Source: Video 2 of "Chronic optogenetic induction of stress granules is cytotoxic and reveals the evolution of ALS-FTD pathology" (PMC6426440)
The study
The authors build a light-controlled version of G3BP1, a stress granule protein, to test in living cells, without chemical or heat stress, what follows when G3BP1 is made to self-associate. In Opto-G3BP1 the N-terminal dimerization (NTF2L) domain of G3BP1 is replaced by CRY2 PHR, a plant domain that self-associates under blue light, joined to a red fluorescent protein.

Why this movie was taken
It is part of the first description of the tool. Human U2OS cells stably expressing Opto-G3BP1 get a single 5 ms pulse of 488 nm light (about 2.5 MW/cm2) in a defined region, then are imaged with a 561 nm laser on a spinning disk confocal, about one frame per second. Red is the Opto-G3BP1 protein (mCherry, probably; an mRuby version also exists). Single panel; the region is not outlined in the frames shown. The printed clock runs from 0 to 5 min 44 s; whether zero is exactly the pulse is not stated. Scale bar 10 µm. A companion movie shows cells with the light-sensitive tag alone.

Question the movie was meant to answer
Does the distribution of Opto-G3BP1 in the cell change after a blue-light pulse and, if so, where, how soon, and how does it behave over the following minutes?

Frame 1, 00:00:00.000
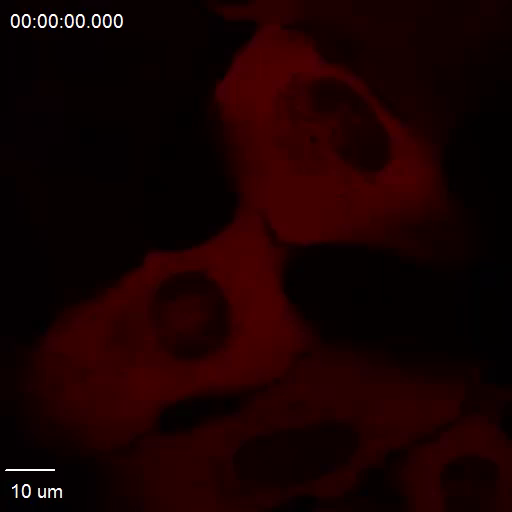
These human U2OS cells hold Opto-G3BP1 dispersed through the cytoplasm. The protein forms a smooth haze with no resolvable granules and is largely excluded from the oval nuclei, much as G3BP1 is distributed in unstressed cells. Small clusters below the resolution limit could still exist. Two neighbours express more of it than the cells beneath them, a difference that may matter if assembly depends on concentration. Small unlabelled gaps beside the upper cell's nucleus are probably organelles or vesicles that exclude the protein.

From other work, stress that blocks translation initiation releases mRNAs from polysomes. G3BP1 dimerizes through its NTF2L domain, binds RNA through its C-terminal RRM and RGG regions, and so helps crosslink mRNPs into stress granules. Here CRY2 PHR replaces NTF2L: blue light excites its flavin and drives oligomerization, which reverses over minutes in the dark. The RNA-binding end remains, so clustering could create a multivalent RNA-binding scaffold.

The experiment asks whether self-association alone, without stress, is enough to condense this protein. Whether the pulse has already been given is unclear, but the cells show no visible assembly yet, so this serves as the baseline. The marker reports only Opto-G3BP1; it cannot show whether RNA or other granule proteins join.

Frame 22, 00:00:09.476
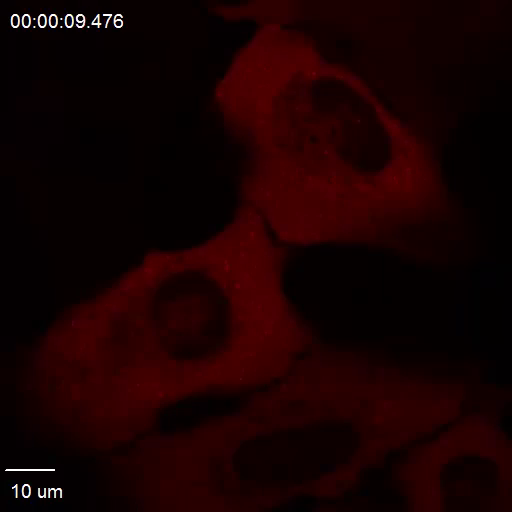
Opto-G3BP1 has begun to assemble: within seconds of the pulse, tiny puncta nucleate in the cytoplasm of the two brighter cells. The pulse betrays itself. Between 4.0 s, where the clock slips its rhythm, and 7.5 s, the marker in a patch on the upper cell's outer flank drops to under a third of its brightness, probably bleached by the intense light. Clock zero was thus a pre-pulse baseline. The dark patch starts refilling by 9.5 s, so unassembled protein is diffusing in.

Faint grain shows by 7.5 s and distinct puncta at 8.5 and 9.5 s. They are densest about 16-24 µm from the bleached patch and thin out farther away, so cells well outside it received enough scattered or spread light to activate CRY2, though soft early frames may hide the weakest. Activated CRY2 is probably oligomerizing wherever it meets other Opto-G3BP1 molecules, producing many scattered seeds. Most protein is still dispersed. The dimmer cells below show few if any puncta, which fits less protein, less light, or both. A spot appears over the upper nucleus with the first puncta, perhaps in cytoplasm above or below it.

In other work, arsenite granules take many minutes to appear, so this speed points to direct clustering. CRY2 alone could also cluster, so the tag-only control matters.

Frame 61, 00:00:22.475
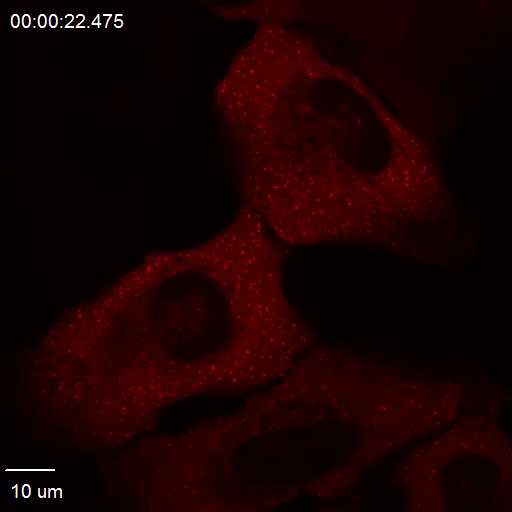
Opto-G3BP1 keeps condensing long after the 5 ms pulse: puncta multiply and brighten steadily from 9.5 to 22.5 s, until hundreds dot the cytoplasm of the two brighter cells. Photoactivated CRY2 stays active for minutes in other work, so activated molecules probably go on diffusing, colliding and joining seeds without further light. The haze between puncta dims by only about 3-5% as they brighten, which fits recruitment from the dispersed pool, though bleaching may contribute. The patch bleached on the upper cell's flank refills to about three quarters of its starting brightness and now forms puncta too, so much of the protein is still freely mobile.

Puncta remain tiny and scattered, so nucleation and growth appear to dominate; fusion is not resolved. They are sparse in the upper cell's vesicle-rich region beside the nucleus, where organelles probably leave less protein.

The dimmer cells now form fewer, fainter puncta. They lie farther from the bleached patch, but the far part of the lower bright cell, at a similar distance, is already several times more densely punctate. This strengthens the concentration explanation; CRY2 clustering is concentration-dependent in other cells (PMC5482817). The spot over the upper nucleus brightens more than threefold alongside the cytoplasmic puncta, so it too is Opto-G3BP1 assembling after the pulse.

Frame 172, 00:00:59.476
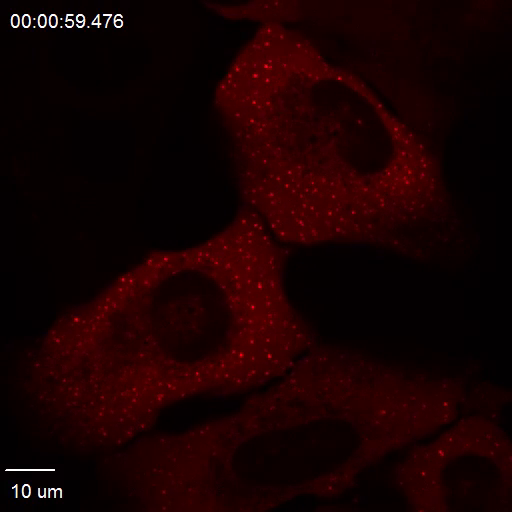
Opto-G3BP1 assembly shifts from seeding toward maturation: over these 37 s existing puncta brighten while the birth of new ones stops. In the two brighter cells the number of puncta still rises for several seconds, levels off between about 27 and 40 s, then falls by roughly a tenth, ending close to where it began. Bright ones meanwhile become more than half again as common. Their apparent width stays near 0.65 µm, about what optical blur alone could give, so they gain protein without visibly enlarging. Small puncta probably lose molecules to larger ones, or collide and merge. No individual fusion can be followed here, and some puncta may simply leave the focal plane. Merging would suggest fluid-like clusters, but sticky aggregates could also coarsen by clumping.

The dimmer cells continue to catch up, with more and brighter puncta, including several beside the lower-right cell's nucleus. Low concentration therefore seems to slow and limit assembly rather than prevent it. Considerable protein remains dispersed, and there is no general dissolution, so CRY2 reversal has not yet outpaced growth.

The spot over the upper nucleus stays in place and reaches its brightest around 35-50 s, much as the cytoplasmic puncta do, so it probably assembles by the same process.

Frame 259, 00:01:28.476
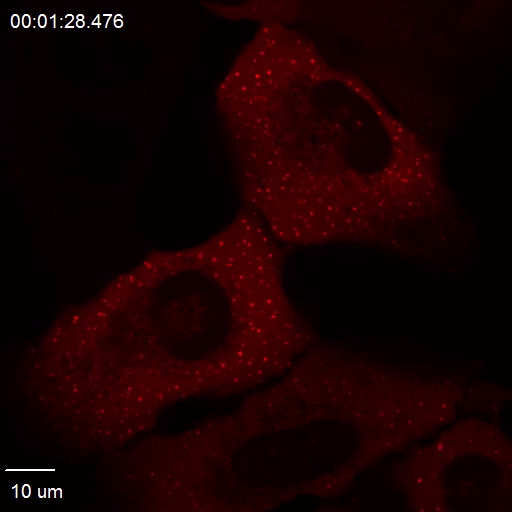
Opto-G3BP1 assembly has reached a near-plateau that is beginning to thin: over these 29 s the two brighter cells keep a similar field of small, scattered puncta with no new burst of nucleation, but their number falls by about a sixth while the brightest ones hold their intensity. Growth and loss are probably close to balance, with loss starting to win as active CRY2 becomes scarcer through dark reversion while existing clusters still hold or exchange molecules. The puncta change places from one sampled moment to the next, so they remain mobile in the cytosol, yet they do not build up into large granules. Few productive mergers, or mergers offset by shedding, could explain that; the frames cannot separate these.

The dimmer cells have stopped catching up: their puncta are no more numerous and look somewhat fainter. Less protein would leave them closer to the assembly threshold, so they might lose clusters first as CRY2 reverts, but bleaching or focus could also dim them. Substantial dispersed protein remains everywhere, so a single pulse condenses only part of the pool.

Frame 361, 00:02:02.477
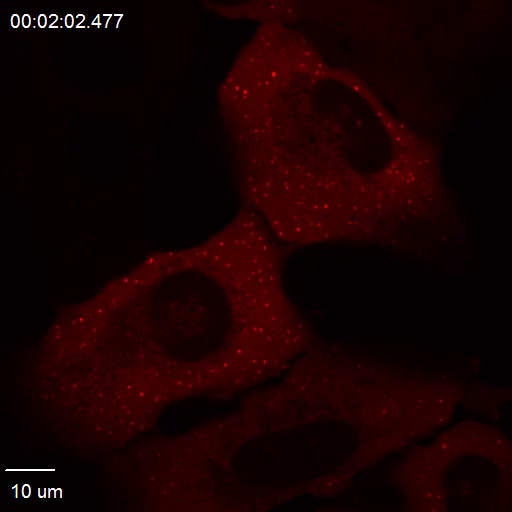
Opto-G3BP1 assembly is tipping from plateau into slow disassembly. Over these 34 s the puncta in the two brighter cells become gradually fewer and fainter, while the dispersed protein between them stays about as bright. Bleaching alone should dim both, so clusters are probably returning molecules to the soluble pool, although focus drift could hide some. As CRY2 reverts in the dark, each cluster loses the multivalent contacts holding it together, and no new light replaces them.

The loss is uneven. Several bright puncta persist near the upper cell's outer edge, perhaps because larger clusters shed molecules more slowly or gained material from neighbours. The large dim cell loses most of its visible puncta, supporting the idea that low concentration leaves it nearer the assembly threshold; its small neighbour keeps a few.

Fading this early suggests that one pulse makes reversible clusters, not self-sustaining granules. The spot over the upper nucleus stays in place but loses about a quarter of its brightness, in step with the cytoplasmic puncta.

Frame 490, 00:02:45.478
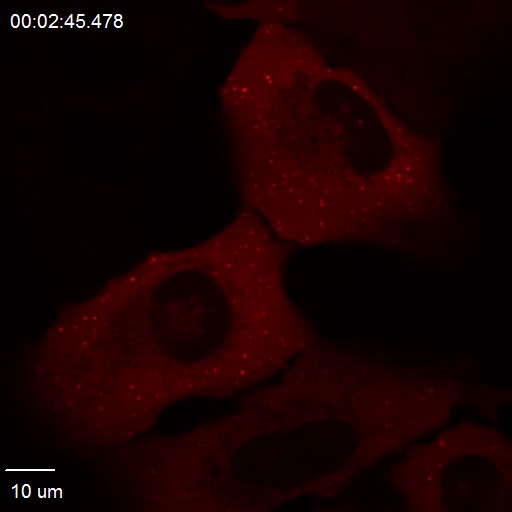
Disassembly of Opto-G3BP1 is now clear: over these 43 s the two brighter cells steadily lose puncta, most of the survivors fade, and the cytoplasm between them looks smoother but no darker. The clustered signal halves while the haze holds or rises slightly. That pattern favours clusters dissolving back into the soluble pool over bleaching. The decline is gradual and occurs across the whole cytoplasm, as expected if CRY2 molecules revert independently in the dark and each cluster loses crosslinks until it falls apart or below detection. Assembly took seconds; this reversal takes minutes.

The faintest puncta disappear most, while a few bright ones near the upper cell's outer edge persist and stay roughly in place. These probably began with more molecules, or are held by nearby structures; their slow movement argues against free diffusion for this subset. The large dim cell is almost clear, with only a few faint puncta left, again fitting a concentration threshold. The spot over the upper nucleus holds its reduced brightness, like these longer-lived cytoplasmic clusters.

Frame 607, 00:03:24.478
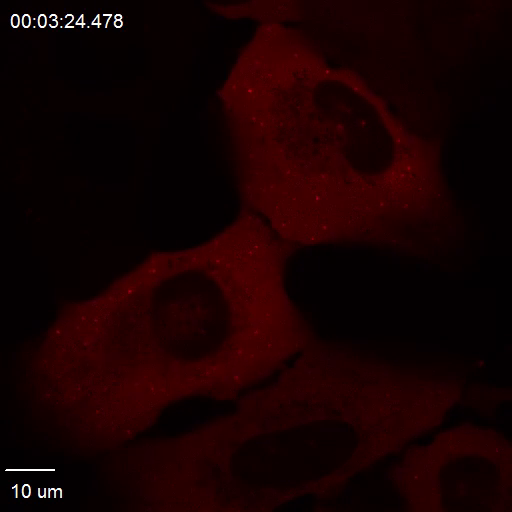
Opto-G3BP1 keeps returning to the soluble pool. Over these 39 s both brighter cells lose most of their remaining distinct puncta, and the survivors are fainter. The loss is gradual and scattered rather than a sudden collapse, consistent with CRY2 reverting molecule by molecule. Cytoplasmic haze stays about as bright, and the small organelle gaps beside the upper nucleus remain sharp, so bleaching or general defocus is an unlikely main cause.

Even the longer-lived clusters are now shrinking: the bright group near the upper cell's outer edge is reduced to roughly one prominent punctum. In the lower bright cell, a punctum at the margin dims as it shifts slowly inward, probably carried with the cell edge. The large dim cell is nearly clear, and its small neighbour keeps few puncta.

The spot over the upper nucleus persists, slightly fainter, and has shifted by about half a micrometre; a slow nuclear cluster, or one in cytoplasm above or below, remains possible.

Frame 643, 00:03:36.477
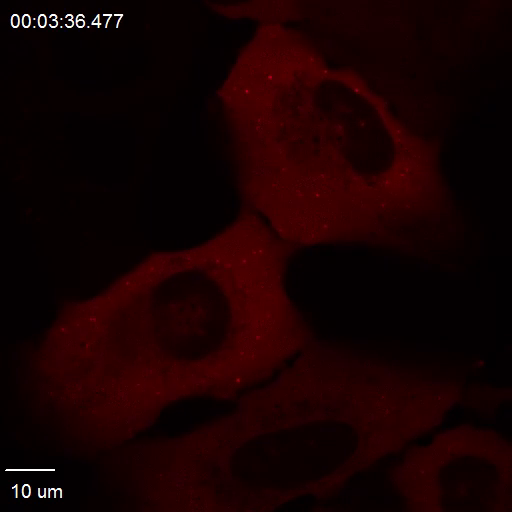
Opto-G3BP1 disassembly is in its slow tail: over these 12 s the fainter puncta thin a little further, mainly beside the far end of the upper nucleus, while the soluble protein stays about as bright. Most of what remains is a small set of longer-lived clusters. Several in the upper cell, including one against the nuclear rim and two in the lower cytoplasm, shift by only about a micrometre or less. Attachment to organelles or cytoskeleton, or crowding, could restrain them; the movie cannot tell which.

One prominent punctum emerges in the upper cell's outer cytoplasm within a few seconds, then holds its place. With no new light, it more likely moved into the focal plane than assembled afresh. This tempers the last note's count of one bright survivor there, since a single optical slice misses clusters above and below.

The large dim cell stays nearly clear. The spot over the upper nucleus persists but looks fainter, a difference focus could explain.

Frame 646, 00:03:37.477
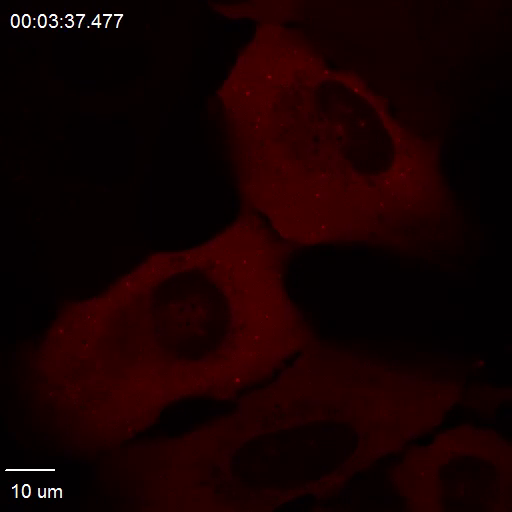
Opto-G3BP1 makes no clear further step in disassembly over this single second. The longer-lived clusters in the upper cell can be matched one to one: the pair near its outer edge, the one against the nuclear rim and the two in the lower cytoplasm all persist, each shifting by about half a micrometre or less. Jitter this small fits clusters that are hindered by crowding or loosely tethered, though one step cannot tell these apart.

Several faint puncta are no longer visible, including a close pair in the lower bright cell near its contact with the upper one. Clusters and soluble haze dim together in every cell, the haze by about 6%, however, and CRY2 reversion over minutes would not do that in a second, so image quality or focus is the likelier cause and these losses should not be counted as dissolution. The spot over the upper nucleus stays in place and no fainter than a second earlier, but it has not regained its earlier brightness.

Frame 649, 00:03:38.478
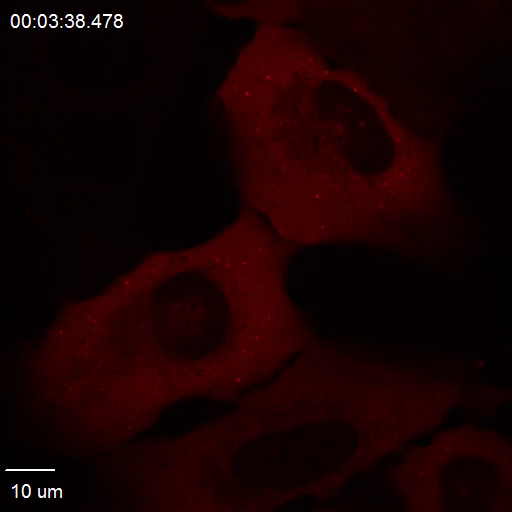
Opto-G3BP1 shows no real new assembly or disassembly over this second. Faint puncta are visible again in both bright cells, including several in the lower one between its nucleus and its contact with the upper cell, where a close pair had seemed lost. Fine cytoplasmic grain and the texture of the organelle-rich zone beside the upper nucleus sharpen at the same time, so image quality explains the change better than renewed CRY2 clustering, which would need fresh light. This supports not counting the last second's losses as dissolution: small clusters still persist near the detection limit, so counts from single frames are unreliable.

The longer-lived clusters near the upper cell's outer edge, at its nuclear rim and in its lower cytoplasm persist, shifting by roughly a quarter micrometre or less. That again fits hindered or tethered clusters. The spot over the upper nucleus also stays put.

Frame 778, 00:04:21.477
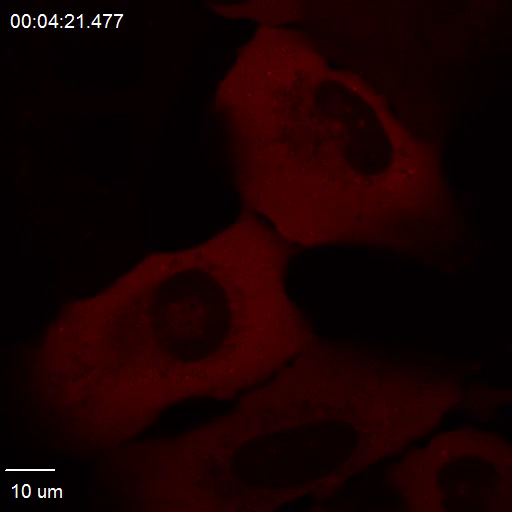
Even the longest-lived Opto-G3BP1 clusters are now dissolving, and the protein is returning almost completely to its dispersed state about four minutes after the pulse. In the upper cell, the two clusters in the lower cytoplasm dim progressively over about half a minute before vanishing. One of the outer-edge pair is lost by 4:07, and its partner fades steadily to the limit of detection by 4:20. The nuclear-rim cluster remains, fainter. The lower bright cell is nearly clear, and the small dim neighbour keeps a punctum beside its nucleus.

Soluble protein stays about as bright, so bleaching alone does not explain the loss. Organelle gaps and nuclear texture do change, suggesting a slight focal shift that may hide some clusters. Clusters probably fall apart once too few active CRY2 contacts remain, before every molecule has reverted.

The spot over the upper nucleus outlasts most cytoplasmic puncta but is fading as well, now well under half its peak brightness, so it looks like a longer-lived member of the same population.

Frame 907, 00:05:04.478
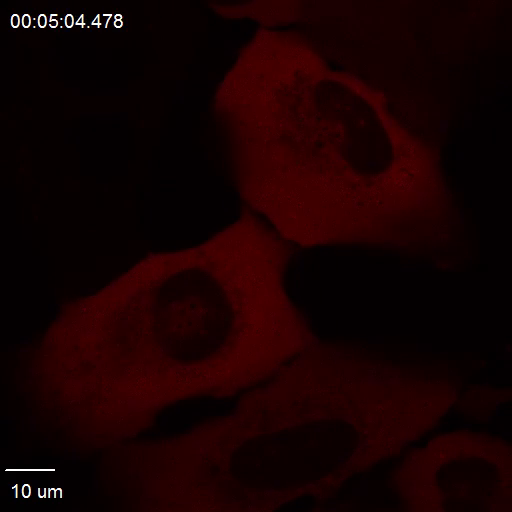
Opto-G3BP1 has now lost almost all its prominent clusters and is again nearly uniformly dispersed, about five minutes after the pulse. In the upper cell, any trace of the outer-edge punctum is gone, and the nuclear-rim cluster outlasts it, then weakens from about 4:35 and is barely distinguishable by 5:04. The small dim neighbour still holds a faint punctum beside its nucleus, so even a low-expressing cell can keep an occasional long-lived cluster. Organelle gaps in the upper cell are at least as sharp as before and the haze is about as bright, so defocus or bleaching is unlikely to explain these losses.

Too few active CRY2 contacts probably remain to hold even the larger clusters together. RNA binding through the retained C-terminal end, if engaged, evidently does not sustain visible granules without continued self-association. Clusters below the resolution limit could persist, and faint grain remains in the cytoplasm.

The spot over the upper nucleus is still visible, but at only about a third of its peak brightness.

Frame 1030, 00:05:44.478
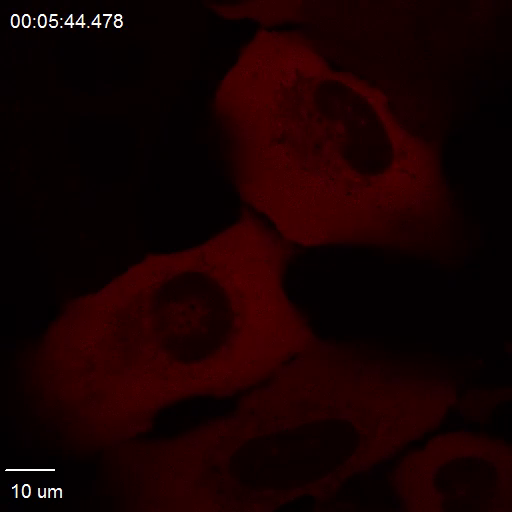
Opto-G3BP1 stays dispersed through these last 40 s. The small dim neighbour loses the last punctum beside its nucleus within about 15 s. No distinct cytoplasmic puncta return in any cell, and the haze is about as bright as before. The system has therefore settled back near its pre-pulse distribution, as expected once most CRY2 has reverted and no new light activates it; in other cells small CRY2 aggregates also dissociate within ten minutes in the dark (PMC5601944). Clusters below the resolution limit could remain.

Over the lower bright nucleus, a central patch with small unlabelled holes becomes clearer. The holes resemble the organelle gaps in the cytoplasm, so this is probably cytoplasm lying in a fold above or below the nucleus, brought out by a slight focal shift, not nuclear assembly. The upper nucleus also keeps faint spots. The longest-followed of these appeared with the first puncta and has faded over minutes, so it is probably an Opto-G3BP1 cluster in a similar cytoplasmic fold, though a nuclear position cannot be excluded.

Overall, one pulse drove widespread cytoplasmic clustering within seconds, coarsening over about a minute, then dissolution over roughly two to five minutes. Clustering here needed no added stressor, but only the tag-only control can show what the G3BP1 portion contributes.

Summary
Opto-G3BP1 replaces the G3BP1 dimerization domain with CRY2 PHR, so blue light drives self-association while the RNA-binding end remains. At clock 0 the protein is dispersed in the cytoplasm and largely excluded from nuclei. Between 4.0 and 7.5 s a patch on the upper cell's outer flank loses over two thirds of its signal, probably bleached by the pulse, then refills by diffusion. Faint grain appears at 7.5 s and distinct puncta by 8.5–9.5 s, first in the two brighter cells and densest within about 30 µm of the patch. Hundreds of puncta fill these cells by 22 s as the haze between them dims slightly. Their number peaks around 27–40 s, then falls by about a tenth by 59 s as bright ones become commoner, suggesting coarsening, though no fusion was resolved. Clustered signal stays near its peak from about 0:35 to 1:25, halves by about 2:15 and is down to about a fifth by 3:05. The last faint punctum goes soon after 5:04, and the protein is dispersed at 5:44. The persistent haze favours clusters releasing protein over bleaching. CRY2's dark reversion, known from other work, probably sets this pace. Dimmer cells assemble fewer clusters and clear sooner.

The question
Yes, the distribution changes: after the pulse, part of the dispersed Opto-G3BP1 gathers into many small cytoplasmic puncta, in cells well beyond the bleached patch as well as around it. They appear within seconds (7.5–9.5 s), are prominent at 22–88 s, decline clearly by 2:00 and are essentially gone by 5:04–5:44. The movie answers where, how soon and how it behaves clearly, best shown by 0:00, 0:09, 0:59, 3:24 and 5:44. Delay from the pulse is at most about 5 s, since the bleached patch places the pulse between 4.0 and 7.5 s and distinct puncta are present by 8.5 s. The movie does not show whether RNA or other stress granule proteins join, whether the clusters are liquid, or what the G3BP1 portion adds. In the companion tag-only movie a similar bleached zone appears but no new puncta follow, which points to the G3BP1 portion, although expression was not matched. In another companion movie GFP-TIA1 gathers at Opto-G3BP1 puncta, but under repeated blue light.

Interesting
1. Cells with less Opto-G3BP1 form fewer, fainter puncta and the large dim cell clears early. This could mean a concentration threshold for assembly. Moderately sure: the dim cells lie farther from the bleached patch, yet the far part of the lower bright cell, at a similar distance, is much more densely punctate. Few cells are seen. Test: measure expression against puncta number and lifetime in many cells under uniform, graded light.

2. A few puncta outlast the rest by a minute or more. They may be larger, or tethered to organelles or cytoskeleton. Their shifts of about half a micrometre or less per second do not settle this, because most puncta moved as little when assembly was at its height. Fairly sure of the persistence, unsure of the cause, because one optical slice is imaged. Test: track puncta in 3D with organelle and microtubule markers, then depolymerize microtubules.

3. A spot over the upper nucleus appears with the first puncta, peaks at about 0:45, and fades to half only near 3:50, over a minute and a half later than the cytoplasmic population. It is probably the same reversible clustering in cytoplasm folded over or into the nucleus, where protein may be slower to escape; a nuclear cluster remains possible. Low confidence in its location. Test: z-stacks with nuclear-envelope and DNA markers, with and without the pulse.

